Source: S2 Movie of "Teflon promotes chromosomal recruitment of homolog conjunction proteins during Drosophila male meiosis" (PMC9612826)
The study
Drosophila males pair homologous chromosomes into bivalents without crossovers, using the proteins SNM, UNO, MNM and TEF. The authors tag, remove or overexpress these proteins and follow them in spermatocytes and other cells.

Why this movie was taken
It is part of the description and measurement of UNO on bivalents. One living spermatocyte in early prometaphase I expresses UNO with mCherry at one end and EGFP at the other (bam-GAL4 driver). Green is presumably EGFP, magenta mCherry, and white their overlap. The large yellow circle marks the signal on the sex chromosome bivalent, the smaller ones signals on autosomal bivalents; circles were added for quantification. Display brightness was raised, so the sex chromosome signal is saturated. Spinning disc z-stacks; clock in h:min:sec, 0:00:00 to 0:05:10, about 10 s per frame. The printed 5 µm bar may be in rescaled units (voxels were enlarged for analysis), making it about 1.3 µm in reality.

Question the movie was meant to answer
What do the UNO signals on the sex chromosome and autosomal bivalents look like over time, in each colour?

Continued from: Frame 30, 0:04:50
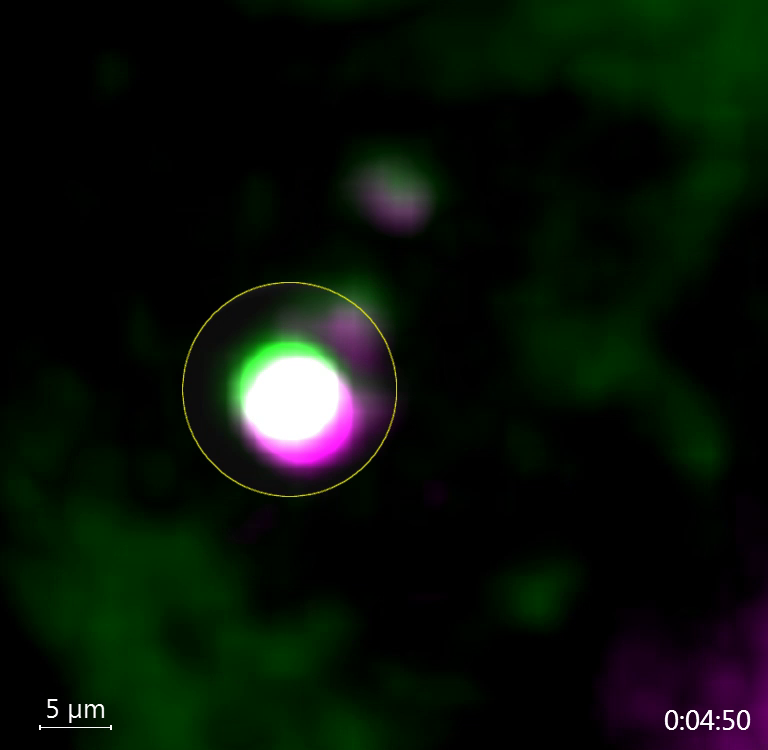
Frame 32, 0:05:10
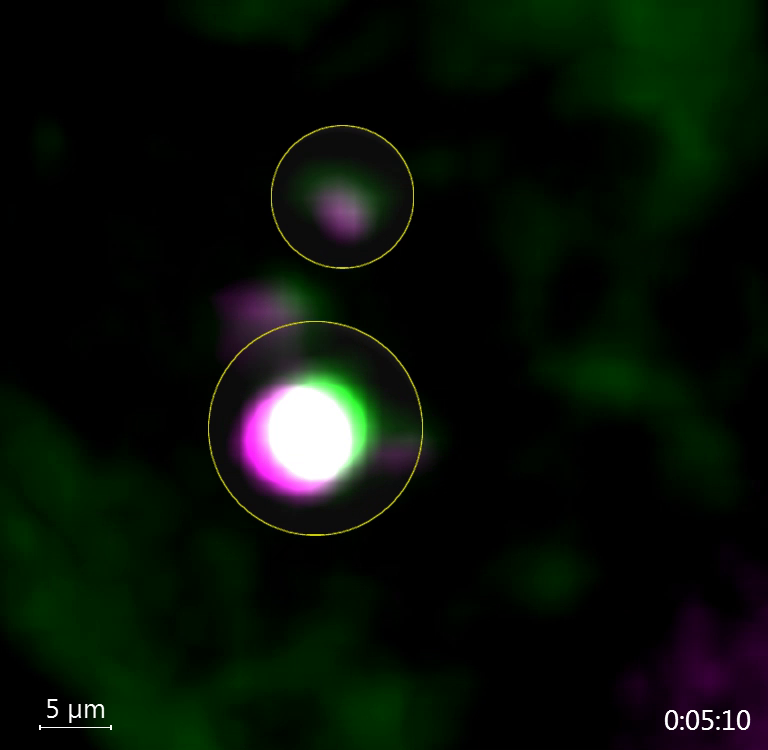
UNO still holds its place on all three bivalents as the movie ends, and they have not settled at a plate. The sex bivalent first moves about 0.8 µm away from the autosomes (if the rescaled bar is right), the way mCherry had pointed, then nearly stops. Only then do both autosomes swing 0.6–0.8 µm the same way around it, each roughly where its mCherry pointed at 0:05:00. The nearer one turns somewhat further, about 18° against 11°, and its gap widens by about a tenth, so group rotation probably combines with individual kinetochore pulls; the surrounding cytoplasm shifts much less.

The sex bivalent does not follow its own mCherry offset at 0:05:00, and its tags then swap sides, as a brief to-and-fro between exposures would do. Across five minutes the tags never part progressively, so cleavage is unlikely: UNO stays compact and abundant on the sex bivalent and faint on autosomes, though the farther autosome's spot ends more compact and nearly twice as bright as it began. The small site moves outward again but stays joined to the sex bivalent by a thin bridge carrying both tags, which favours a physical tether, or at least close association; its identity is unresolved.

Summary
In fly spermatocytes, conjunction proteins rather than chiasmata join homologs, and the join must withstand spindle pulling until anaphase I. At 0:00:00 UNO forms one compact, strong body on the sex chromosome bivalent and two faint patches on autosomal bivalents. For almost two minutes the bivalents mostly drift slowly with the cytoplasm, the autosomes lagging. Individual jumps then begin: the sex bivalent approaches the autosomes by 0:02:00 and is back by 0:02:20, the upper autosome jumps by 0:03:00, and the sex bivalent runs toward the autosomes from 0:03:10 to 0:03:20 before falling back. From about 0:03:50 the group also turns. In other spermatocytes, kinetochores move little for about five minutes after nuclear envelope breakdown and then jump once microtubules catch them (PMC5957430). This cell probably crosses that transition near 0:02:00, but neither spindle nor kinetochores are labelled.

Despite the reversals, all three gaps roughly halve or shrink further between 0:00:00 and 0:05:10, so net gathering is likely, although depth is hidden. The main UNO body neither splits nor gives way, and no bivalent visibly separates.

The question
The movie answers this partly. On the sex bivalent, both EGFP and mCherry mark a single compact body throughout, slightly oval at first and round later, with a small protruding site from about 0:02:10. On the autosomes both tags persist as faint signals (0:00:00, 0:02:00, 0:03:50, 0:05:10). The lower, later farther, autosome's patch becomes more compact and nearly twice as bright in both tags after about 0:02:20, while the other changes little. The tags overlap variably: they part widely at 0:03:10, yet largely overlap at 0:00:00 and 0:03:50. On all three bivalents the mCherry offset tends to point where EGFP appears next and does not grow progressively, which fits mCherry being recorded after EGFP better than cleavage.

The frames cannot give the sex-to-autosome ratio or the true brightness of the sex bivalent, because that signal is saturated. Its saturated area falls by roughly 15–20%, which bleaching, compaction or departure of the small site could each cause. Some autosomal signals also lie outside circles (0:03:10, 0:05:10).

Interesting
1. A small UNO site holding both tags emerges from the sex bivalent's body (0:02:30), swings more than 100° around it by 0:03:50, and remains linked to it by faint signal (0:05:10). It could be an extension of X-Y chromatin or chromosome 4, which usually shares the sex chromosome territory until condensation (PMC9359577). Existence: fairly sure; a physical link: moderately sure, because blur could mimic it; identity: unsure. DNA labelling with a chromosome 4 marker, or FISH after fixation, would test this.

2. Both autosomes end about 45–60° round the sex bivalent from where they began, in the same sense, as the gaps shrink. This could be spindle rotation combined with early congression; spindle growth is known to sweep bivalents centrally even without kinetochore function (PMC5957430). The turn in projection is clear; its cause is not. Imaging tubulin and centrosomes in three dimensions, with colcemid or Spc105 depletion as comparisons, would separate these.

3. UNO on the sex bivalent stays compact through moves of about 1.6 µm in 10 s (if the rescaled bar is right). The assembly may be mechanically cohesive, or may simply experience little tension before bipolar attachment. Moderately sure of the compactness; saturation could hide stretching. Unsaturated imaging with labelled centromeres would measure stretch, and FRAP would measure UNO exchange.

4. The rise in one autosome's UNO signal could be faint dots coalescing, as reported around nuclear envelope breakdown (PMC9359577), or a change in imaging depth. Sure of the rise on display, unsure of the cause. Summed three-dimensional intensity over time would distinguish them.

